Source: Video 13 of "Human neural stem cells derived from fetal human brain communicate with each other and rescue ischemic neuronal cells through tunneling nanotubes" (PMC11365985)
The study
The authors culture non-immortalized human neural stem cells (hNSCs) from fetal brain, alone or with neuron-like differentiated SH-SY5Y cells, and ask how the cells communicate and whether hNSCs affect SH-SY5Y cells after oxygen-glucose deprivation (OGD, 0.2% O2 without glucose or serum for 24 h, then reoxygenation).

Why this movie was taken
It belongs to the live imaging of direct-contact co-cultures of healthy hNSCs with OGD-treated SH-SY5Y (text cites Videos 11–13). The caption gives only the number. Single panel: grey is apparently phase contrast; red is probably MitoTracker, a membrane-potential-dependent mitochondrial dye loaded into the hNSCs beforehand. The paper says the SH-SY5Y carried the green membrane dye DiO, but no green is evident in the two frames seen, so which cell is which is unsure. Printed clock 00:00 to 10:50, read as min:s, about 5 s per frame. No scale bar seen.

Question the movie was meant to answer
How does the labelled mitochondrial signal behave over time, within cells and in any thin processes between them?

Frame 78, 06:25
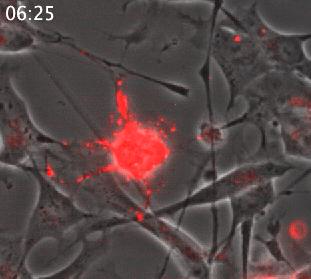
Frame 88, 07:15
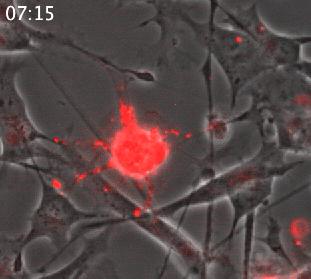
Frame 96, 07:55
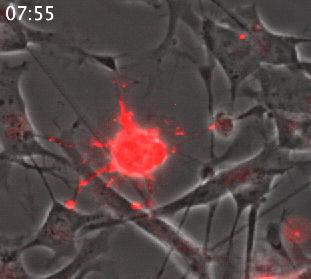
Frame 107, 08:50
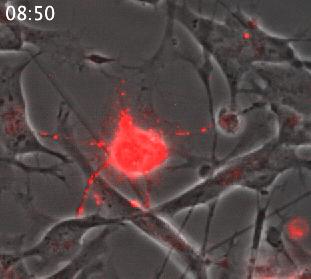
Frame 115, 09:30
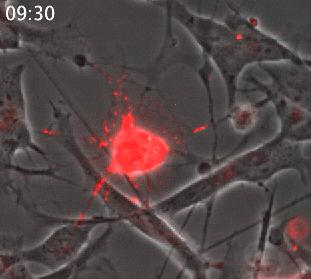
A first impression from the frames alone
Travelling spot swings around the loaded soma at nearly constant distance, as if on a tether. Seen: by eye, the spot starts about 2.4 soma widths from the loaded cell's centre and draws in to about 1.6 by 06:25. From 06:25 to 09:30 it stays about 1.5-1.6 soma widths away while its bearing rotates by roughly 35-40 degrees, from nearly level with the soma to diagonally below it. A beaded strand to it becomes visible near 07:50 and is straight by 08:20-08:50. Inference: a constant radius with changing angle is expected of the tip of a fixed-length, taut extension sweeping sideways and trading one neighbour for another. A particle carried inside either neighbour has no reason to keep that distance. The spot would then belong to the loaded cell long before the strand is visible, and one process could visit several recipients in turn. A curved neighbour margin guiding the spot could mimic this.

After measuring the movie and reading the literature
Retracting cell process swings its bright tip
In one cell of one field, the travelling bright spot is most likely the tip of a mitochondria-loaded process that is being reeled in; it keeps a steady distance from the cell for about three minutes, but the strand shortens and straightens meanwhile, so it is not a fixed-length tether.

What could not be tested comes first. The material has no membrane label for the stem cell, no cut strand and one focal plane, so tension, the cause of retraction and any docking with a neighbour remain unknown. Everything below concerns one process of one cell.

The first reader saw a bright spot swing downward at a steady distance from the loaded cell, and proposed a taut tether of fixed length. The swing is real: over frames 78-115 the spot stays 86.3 +/- 2.2 pixels from the soma centre while its bearing turns by 36-39 degrees. It holds this distance better than its distance to either neighbour (CV 2.5% against 12% and 27%). Drift and repeated frames do not explain it.

The reader was also right that the spot belongs to the loaded cell. The thread joining them is visible from about 01:20, not 07:50. In 17 of 17 sampled frames its outer half is brighter than the same path shifted to either side, although it is broken at frame 89.

The thread does not have a fixed length. Along its course it measures about 105 pixels until frame 47, about 72 at frame 77 and about 52 at frame 95, and this decline holds at nine measurement settings. The outer arm is drawn in and the elbow opens until the strand is straight. I infer that the steady radius comes from shortening and straightening together. A straight path fits the track as well as a circle and predicts nearly the same distances, so constant distance alone could not show a tether. Two results count against a complete rejection: the track bows slightly to the tether's side, and from frame 95 to 107 length is steady while the bearing still turns. A brief fixed-length swing is possible there.

The lower-left cell's margin lies close to the spot's route from about frame 82 and moves the same way. It may guide the tip; this stays open.

In the DiO movies of this field, the spot overlies the brightly labelled left cell around frames 41-51 and then leaves. In a single picture that could pass for donor mitochondria in a recipient. This does not test the paper's confocal evidence.

Of two independent movies opened, one (Video 8) has a bulb reeled in from 155 to 55 pixels, without a swing. The paper calls such strands dynamic and shows one withdrawing, but its figure of this field follows another mitochondrion. Tension-driven straightening of axons against neighbours is known. The finding is an ordinary process retraction, with a caution about overlap.

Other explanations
1. Fixed-length taut tether through the whole window 78-115 (about 5%). For: soma-distance CV 2.5%, against 12% and 27%. Against: length falls from 68-76 to 50-57 px between frames 77 and 95 at all settings; strand is bent until ~92. A fixed-length swing limited to about frames 95-107 remains possible (about 25%).
2. Tip guided by the lower-left cell's moving margin (about 50% as a contributing factor, under 10% as sole cause). For: phase halo within about 6 px of the spot's path at frames 82-106; cell and spot move the same way (net y,x 32,14 and 44,32 px). Against as sole cause: spot moves further and stays joined to the soma. Halo peaks before frame 82 lay 18-20 px away, at the edge of the search, so guidance is untested there.
3. Particle carried in a neighbour (about 5%). Against: visible thread to the soma; spot outruns both bodies.
4. Drift, repeated frames or mis-tracking (under 3%). Drift under 3 px against ~55 px of motion; Video 11 red peak agrees to within 1-3 px.

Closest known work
Nearest opened: PMC11365985 (source; passages and Figs 4, 5, 7, S2). Same cells and dynamic mitochondria-bearing strands, including one that withdraws (Fig. 4B); this tip is not followed or measured.
PMC5478281 (passages opened): axons straighten under tension and shift sideways by adhesion against neighbours. Same mechanics; olfactory axons, no mitochondrial tip.
PMC9806176 (passages opened): pulled tubes bend to a V and return; mitochondria near a tube end stay put. Different cells, force applied.
PMC3705140 (abstract only): growth-cone collapse with neurite retraction.
PMC9950420 (abstract only): swellings on retraction fibres, which are left behind rather than reeled in.
Left as new: only the measured course of one tip over one DiO-positive neighbour and on to another.

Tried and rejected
Fixed-length tether over the whole window: rejected by length at 9 settings. Constant distance as proof of a tether: rejected, since a straight line gives almost the same distances. A general rule for terminal spots: the same soma's lower spot is less constant (58.6 +/- 5.2 px), and Video 8's bulb moves nearly radially. Spot picking up DiO: excess green of 24 falling to about 1 by frame 105, but bright strand beads reach similar values, so overlap and bleed-through cannot be separated. Strand coverage against rotated decoys: uninformative, as decoys found other strands of the same soma; replaced by the sideways-shift control.

